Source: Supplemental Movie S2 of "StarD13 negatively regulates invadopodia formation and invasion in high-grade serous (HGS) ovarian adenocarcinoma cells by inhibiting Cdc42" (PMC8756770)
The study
The authors use siRNA to deplete StarD13, a GTPase-activating protein described earlier as acting on the Rho GTPases RhoA and Cdc42, in human ovarian cancer cell lines, and test adhesion, protrusion, motility and invasion.

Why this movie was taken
It is part of the protrusion experiments. Living SKOV-3 cells (human ovarian adenocarcinoma) were starved and then stimulated with EGF, a chemoattractant for these cells. Three panels side by side, labelled left to right: Luciferase siRNA (control), StarD13 siRNA, StarD13+Cdc42 siRNA (double knockdown). The image is greyscale transmitted light, DIC-like in appearance (the method is not stated for this movie), with no fluorescent marker. The label gives a 60X objective; there is no scale bar. A printed label reads "Starved" at first and "Starved + EGF stimulation" later. The printed clock runs from 00:00:00 to 00:39:00, apparently h:min:s, over 40 frames, so about 1 min per frame.

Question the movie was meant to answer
How do the cell edge and upper surface behave in each siRNA condition, before and after EGF is added?

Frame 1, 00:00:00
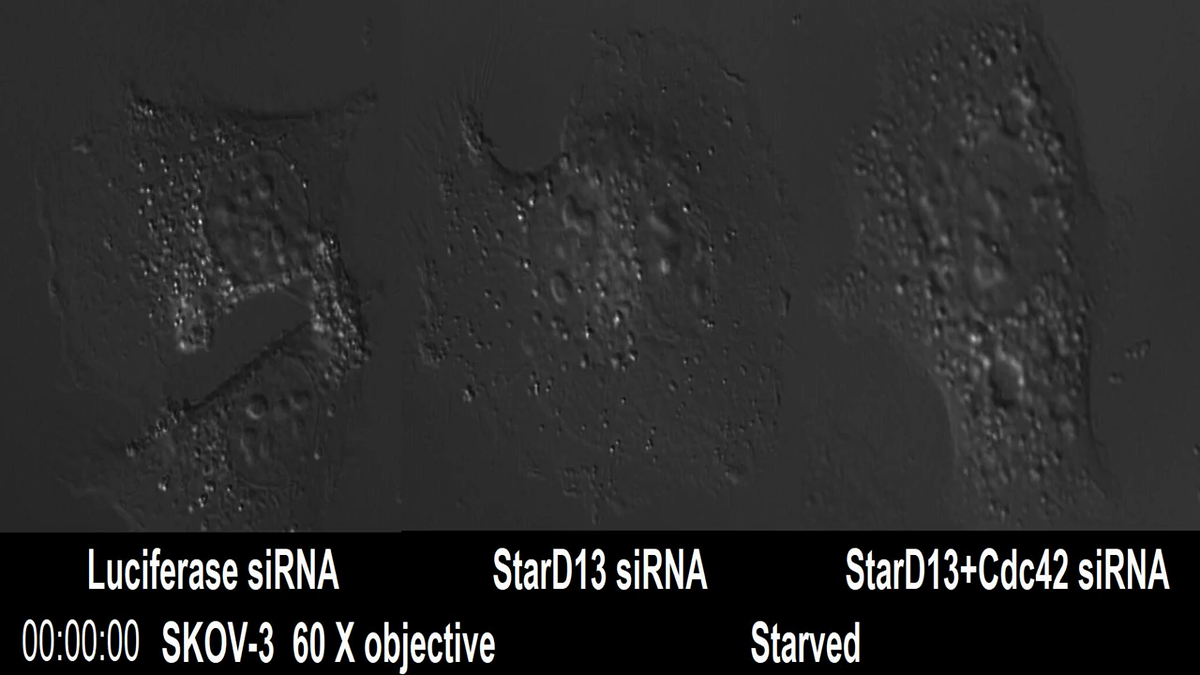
These SKOV-3 cells move by remodelling actin at their margins. In other cells, EGF receptor signalling activates Rac and Cdc42, which drive Arp2/3-branched actin through WAVE and N-WASP. The actin pushes out a thin lamellipodium, or folds the membrane into ruffles where the sheet lifts or forms on the upper surface. RhoA supports actomyosin contraction and adhesion maturation. StarD13, as a GAP, speeds GTP hydrolysis and so switches RhoA and Cdc42 off; losing it should leave them active longer. Removing Cdc42 as well asks whether any change in protrusion depends on Cdc42.

The cells are now starved, so growth-factor drive should be low. The control cells keep vesicles and granules crowded beside nuclei with visible nucleoli, while a thin, nearly organelle-free lamella reaches a faint outer edge. Their smooth concave borders around a cell-free gap suggest edges under tension between adhesions. The StarD13-depleted cell is broadly spread, with scattered granules, one concave margin and fine fibres at its corner, probably retraction fibres. The double-knockdown cell is elongated and granule-rich, with a smooth concave side. No panel shows prominent ruffles, but one frame cannot reveal edge dynamics, and these shape differences may be ordinary cell-to-cell variation.

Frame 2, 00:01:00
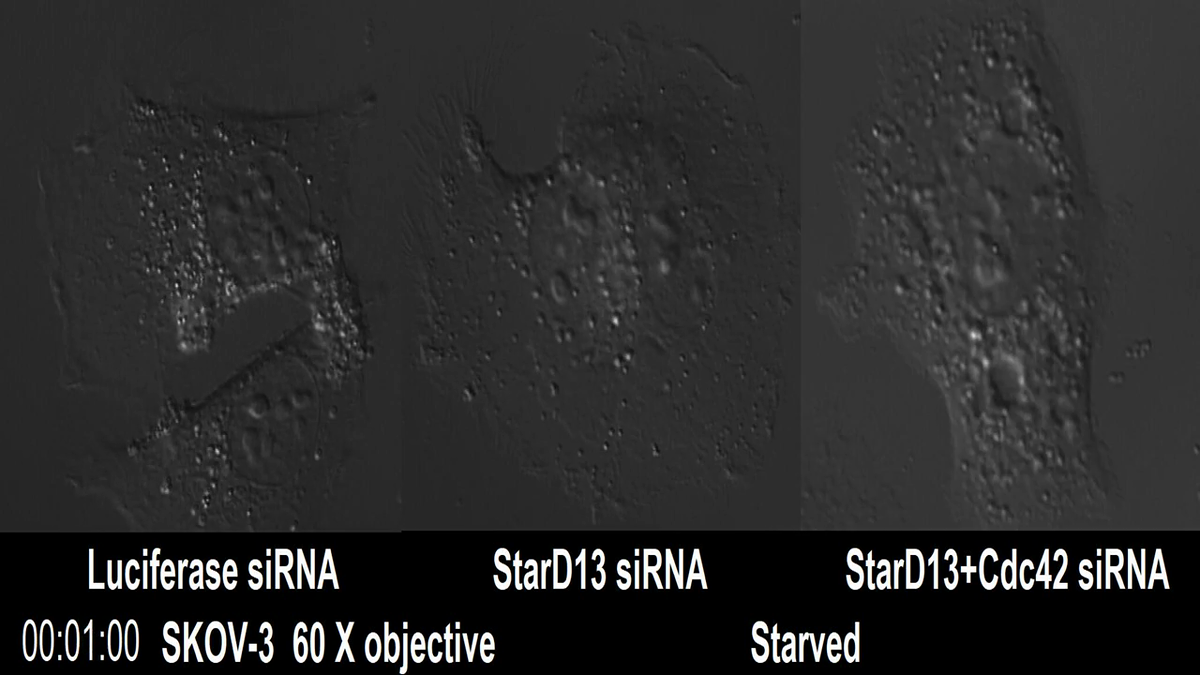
The StarD13-depleted cell is already moving its edges in this first starved minute, although growth-factor drive on Rac and Cdc42 should be low. The granule-filled tip of its corner beside the concave margin draws in slightly, and the fine fibres stay stretched beyond it, as expected if actomyosin pulls the corner back while some adhesions hold. On the shoulder of its upper lobe, a short fold has lengthened into a crisp ridge along the rim, probably a small ruffle built by residual branched-actin assembly. Focus shifts a little, so some of the added sharpness may be optical.

The control cells keep their gap and arched borders, so adhesion and tension there appear roughly balanced. In the double-knockdown cell, many granules change their local arrangement while the nucleus, the large vacuole-like body below it and the concave margin stay in place. That fits short organelle movements, probably motor transport along microtubules plus jostling, without net movement of the cell. So some edge activity precedes EGF in the StarD13-depleted cell, which later responses must be judged against.

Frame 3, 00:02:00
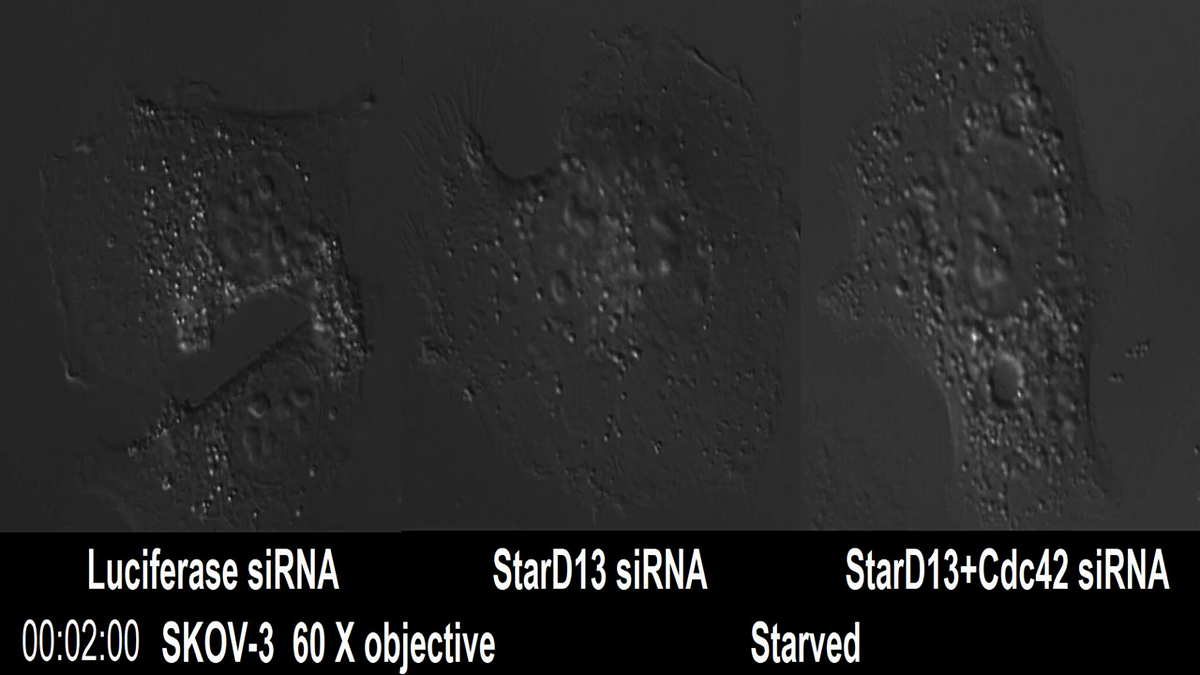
The StarD13-depleted cell keeps pulling in its corner and keeps a fold raised on its lobe, so its starved edge is remodelling rather than resting. The granule-filled tip has retreated again, and the fibres left beyond it are longer, which is how retraction fibres form when a tensioned edge withdraws from adhesions that hold. The crisp ridge along the shoulder persists for a second minute. It could be a small ruffle from residual actin turnover; granules sharpen too, so a focus shift may add to its clarity, but not to the corner's displacement.

The control cell's outer lamella edge is easier to follow, with a small thickening at its lower corner and no clear net movement. In the double-knockdown cell, granules around and below the vacuole-like body shift by short distances in different directions, while that body, the nucleus and the thin, organelle-free band along the concave margin hold position. Its cytoplasm is moving within a cell whose adhesions probably hold its outline steady.

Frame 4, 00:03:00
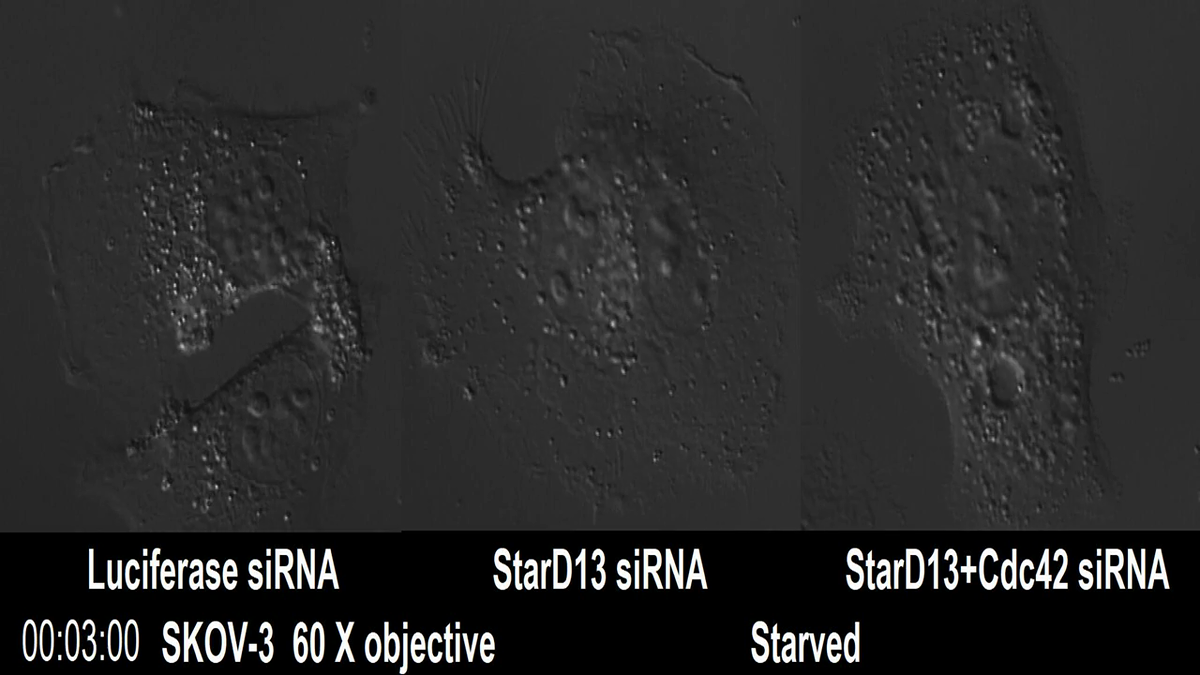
The StarD13-depleted cell continues to withdraw its corner, now about half of the way it will need to go to flatten the concave margin. The tip has moved steadily in each starved minute, and the fan of fibres beyond it has lengthened, so these are probably retraction fibres anchored by remaining adhesions while actomyosin tension draws the edge in. The same cell keeps a crisp ridge along the shoulder of its upper lobe for a third frame. It has not moved inward, so it is a small standing fold rather than a travelling ruffle, but it shows that this cell folds its margin without EGF.

In the control, the thickening at the lamella's lower corner has become less distinct, so it was at most a brief local lift. In the double-knockdown cell, granules beside the nucleus and below the vacuole-like body have rearranged again while that body, the nucleus and the concave border stay put, so intracellular transport continues despite starvation and Cdc42 depletion. A dark linear furrow now stands out on one flank of the nucleus; it could be a shallow fold or aligned organelles, though a small focal shift could also reveal it.

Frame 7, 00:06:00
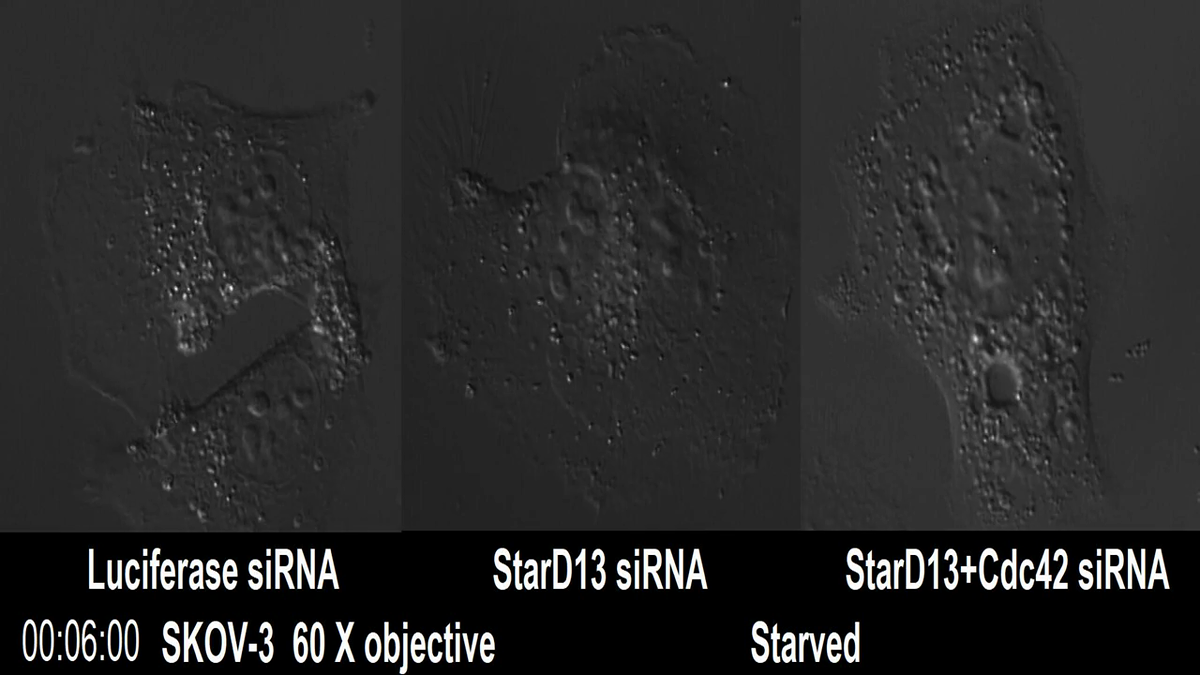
The StarD13-depleted cell has almost finished withdrawing its corner, a movement that has run since the first starved minute. The granule-filled tip keeps retreating until about 00:05:00 and then slows, so the deep concave margin is now a shallower arc. Long fine fibres fan outward from the withdrawn tip, which supports reading them as retraction fibres held by remaining adhesions. Actomyosin tension probably pulled the corner in as some adhesions gave way. Prolonged RhoA activity could favour this, but a single corner cannot show that StarD13 loss caused it.

The ridge on the shoulder broke up by 00:04:00–00:05:00 without travelling inward, and the shoulder edge itself has drawn in slightly. A faint new thickening lies at the tip of the lobe instead, so folding moves from place to place along this margin. Two apparent nuclei flank the central granules, so what I called one cell may be binucleate or two overlapping cells.

The control lamella and double-knockdown margins show no convincing net advance, while granules keep rearranging. The sharper control edge and vacuole-like body may reflect focus.

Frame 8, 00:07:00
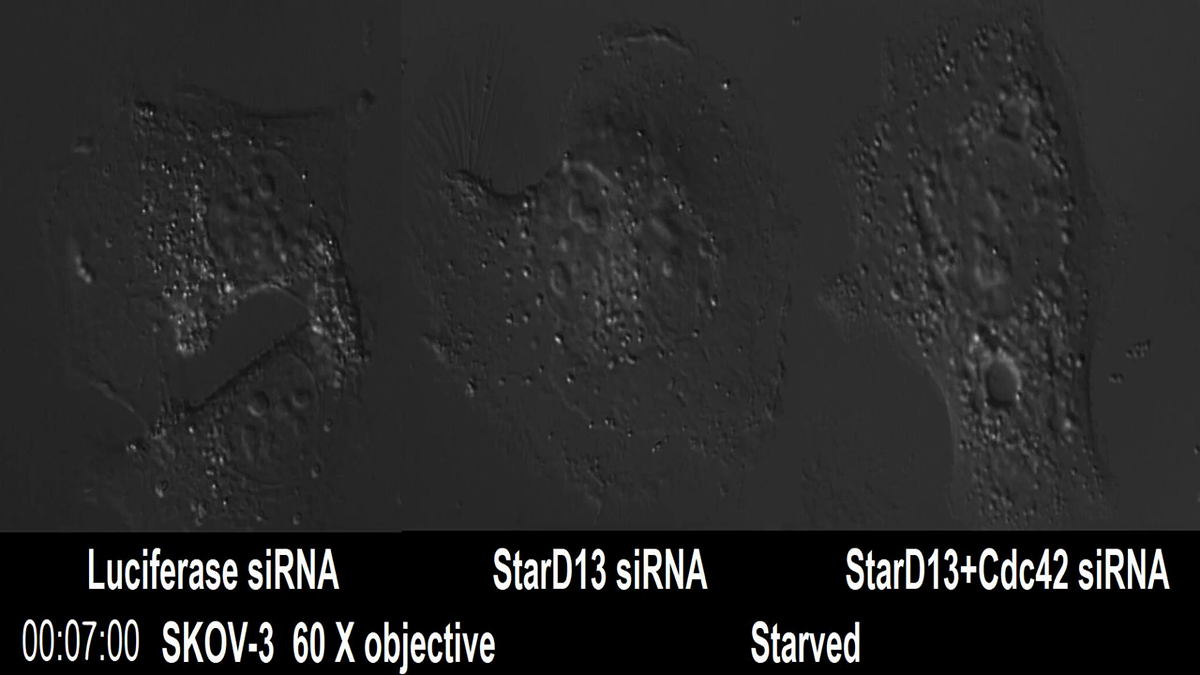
The withdrawn corner of the StarD13-depleted cell has nearly stopped, so its tension and remaining adhesions appear close to balance again. Its tip and the shallow concave margin hold almost the same position, while more of the fan of fine fibres is visible. The fibres probably did not grow in this minute: a focal shift closer to the substrate would reveal them, and their clarity in that plane fits retraction fibres still anchored there. Granules between the two nuclei have rearranged, so transport continues while the outline nearly holds.

The same cell raises a thick, curved crescent at the tip of its upper lobe. The earlier starved ridge lay further along, on the shoulder, and has gone. Folding therefore comes and goes at different sites along this lobe, probably from residual actin turnover, before any EGF.

In the control, a bright elongated body now overlies the outer lamella. It appears within one minute and is much brighter than the lamella's own relief, so it is probably a particle from the medium rather than a surface fold. The double-knockdown margins show no net advance.

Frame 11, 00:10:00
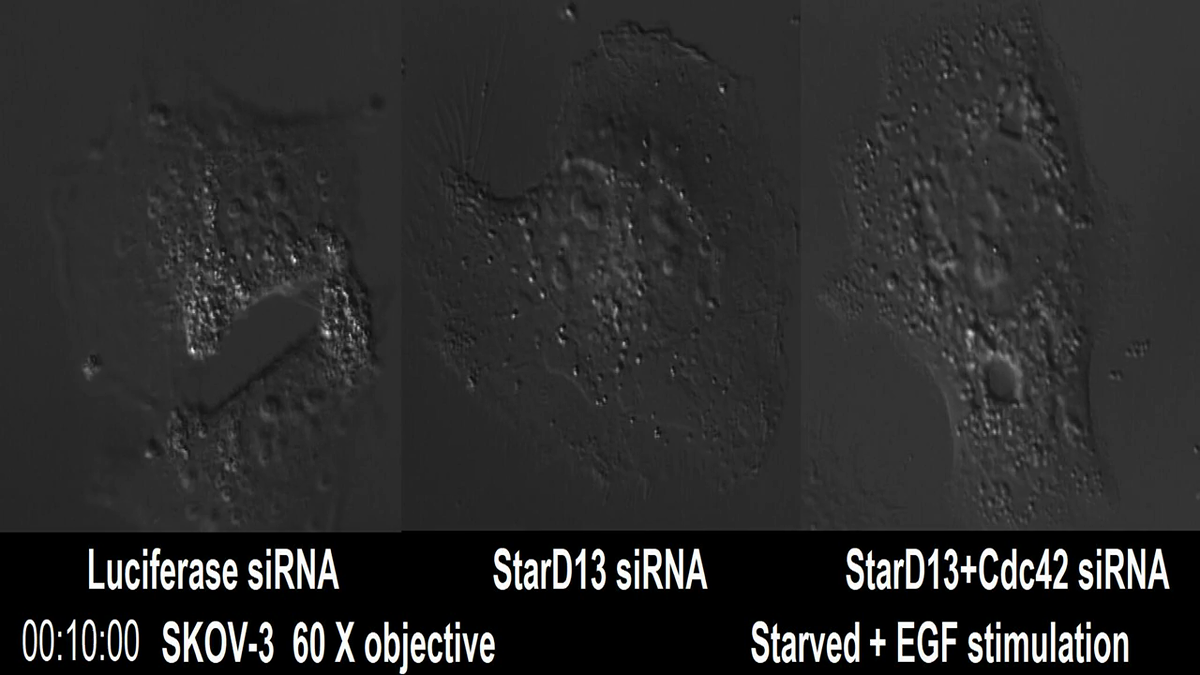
The StarD13-depleted cell starts to remodel opposite ends of its outline as EGF arrives (the label changes at 00:09:00). At the end away from the lobe, its lower margin begins a clear withdrawal, moving in by about a twentieth of the cell's length since 00:07:00 and carrying a granule cluster with it. At the lobe, the fold on the rim is longer and more irregular, the shoulder stops drawing in, and the flank facing the gap takes a small step outward. In gastric carcinoma cells, EGF raises ruffling within 1–2 minutes, and contraction with retraction fibres follows at the trailing edge [PMC3459943], so front protrusion and rear contraction after EGF receptor signalling are plausible here. The rear had begun to creep by 00:08:00, however, and the rim was folding before EGF, so onset cannot be tied to EGF alone.

The control field shifts sideways and loses focus at 00:08:00, perhaps because the dish was handled to add EGF. Its lamella is hard to read, and the bright body that settles near its lower corner is probably a particle. The double-knockdown cell keeps its margins and vacuole-like body in place while granules rearrange.

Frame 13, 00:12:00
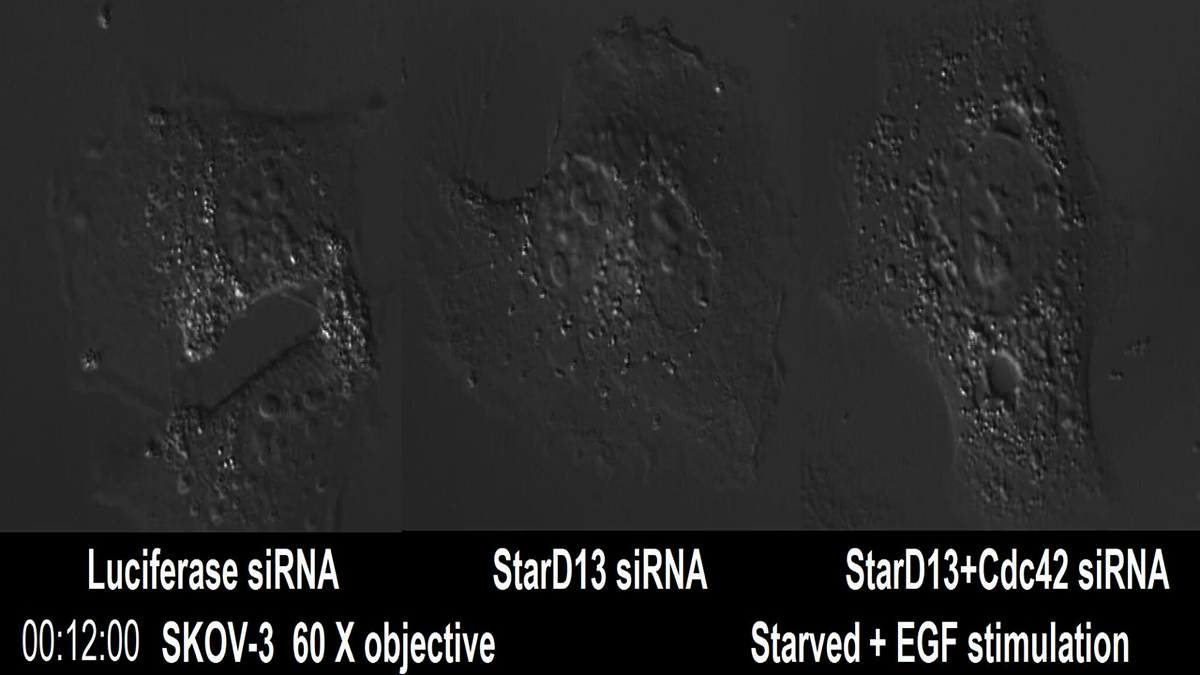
The StarD13-depleted cell is retracting its rear while it folds its front and side, so it appears to be polarising. The lower margin, opposite the lobe, has moved in by a further twentieth or so of the cell's length in two minutes, leaving the lower end of the side edge behind as an anchored point. Actomyosin contraction and adhesion release probably drive this. In A549 lung cancer cells, StarD13 depletion kept RhoA active at the tail and hindered its detachment [PMC7487901], so this withdrawal shows that tail release was not blocked here.

The side edge carries a crisp, broken ridge at 00:11:00 that persists, less sharply, at 00:12:00, and the lobe's rim stays scalloped. The focal plane has risen, fading the older retraction fibres, yet these folds remain visible, so they probably stand above the substrate as small ruffles. Rac-driven branched actin downstream of EGF receptor is the likely motor, although the side edge had already thickened at 00:08:00.

The control and double-knockdown cells show no comparable change, though thin margins may lie below focus. In the double-knockdown cell, granules rearrange between steady borders; the furrow noted earlier now runs into the nuclear outline, so it is probably the nuclear edge.

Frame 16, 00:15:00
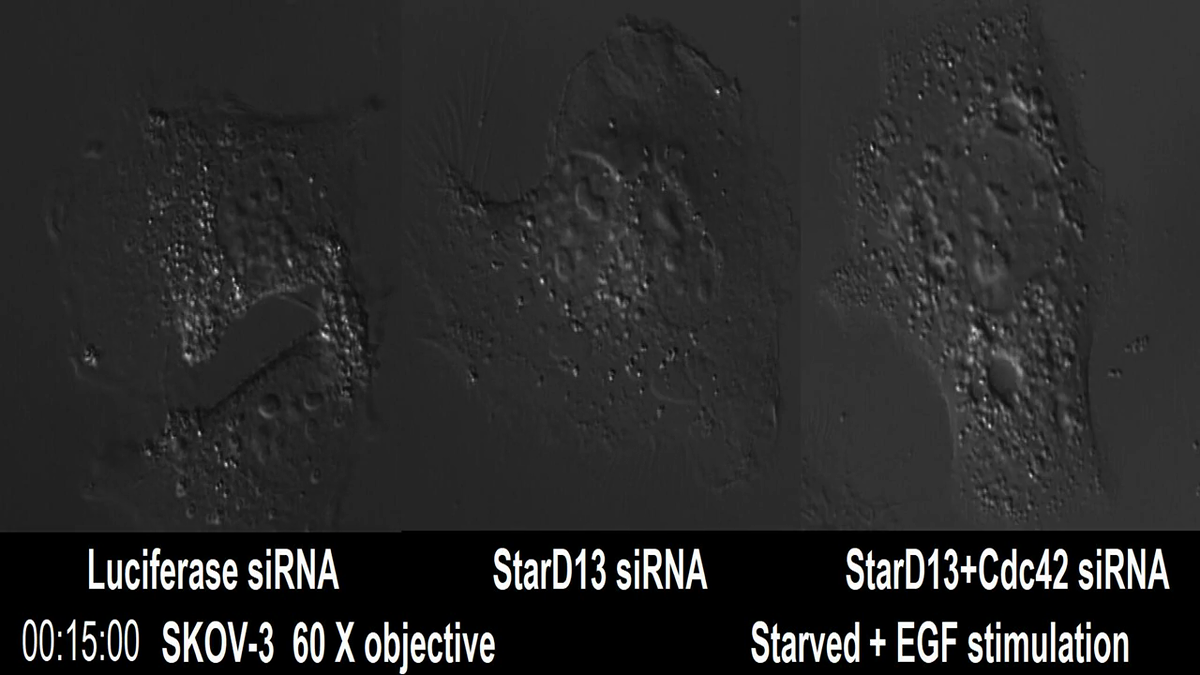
The StarD13-depleted cell completes the fast part of its rear withdrawal about six minutes after the EGF label appears. The lower margin slows, having moved in by about a tenth of the cell's length since 00:07:00, and fine fibres now run out from it over the vacated substrate, so these are new retraction fibres. The lower end of the side edge stays behind as a rounded, thin lobe. Both nuclei are edging toward the upper lobe, as when a contracting rear pushes the cell body toward its front.

At that front, the scalloped rim has become a more continuous, irregular ridge along the shoulder, from 00:14:00 faint wrinkles cross the sheet behind it, and the gap-facing flank has stepped outward again. Branched actin downstream of EGF receptor is probably raising folds and extending the margin slowly. Focus has shifted, so some added detail may be optical, but not the displacements.

In the double-knockdown cell, the faint, uneven fringe outside the flank beside the nucleus was already faintly visible in starved frames, so it is a thin margin rather than an EGF-induced protrusion. Its concave margin holds. The control cells keep their gap, without clear new ruffling.

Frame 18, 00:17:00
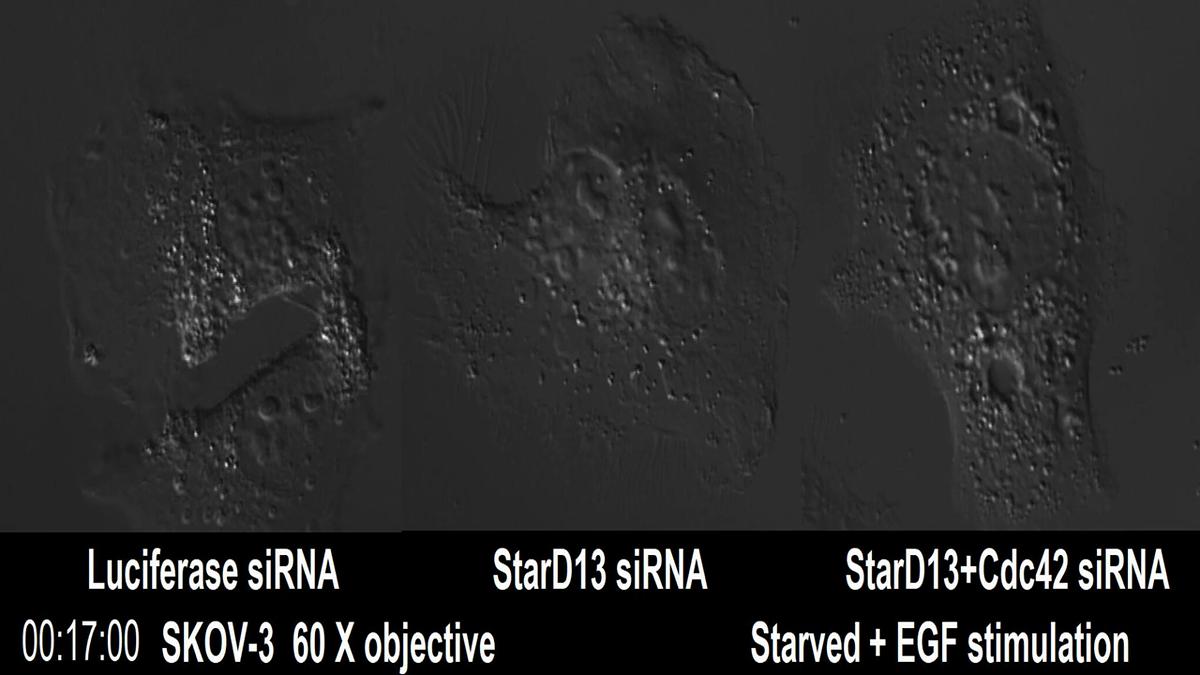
The StarD13-depleted cell keeps ruffling at its front while its rear comes to rest, about eight minutes after the EGF label appears. Its lower margin barely moves now, and a comb of fine retraction fibres covers the substrate it left. Its upper lobe still carries an irregular, broken ridge from the tip along the shoulder, and the thin sheet behind it stays wrinkled. Both persist as the focal plane drops, so focus alone is a poor explanation. Branched actin is probably still being assembled there. The gap-facing flank beside the nucleus creeps outward, while the older withdrawn corner and concave margin nearly hold, so protrusion is slow and confined to the lobe.

The control's outer lamella edge is readable again at 00:17:00. It is fairly smooth, close to its starved position once the field's shift is allowed for, and without obvious folds, so the weak response I noted while it was defocused was probably not just a hidden one.

In the double-knockdown cell, the faint fringe beside the nucleus remains, but it does not measurably extend. Granules keep rearranging between steady borders.

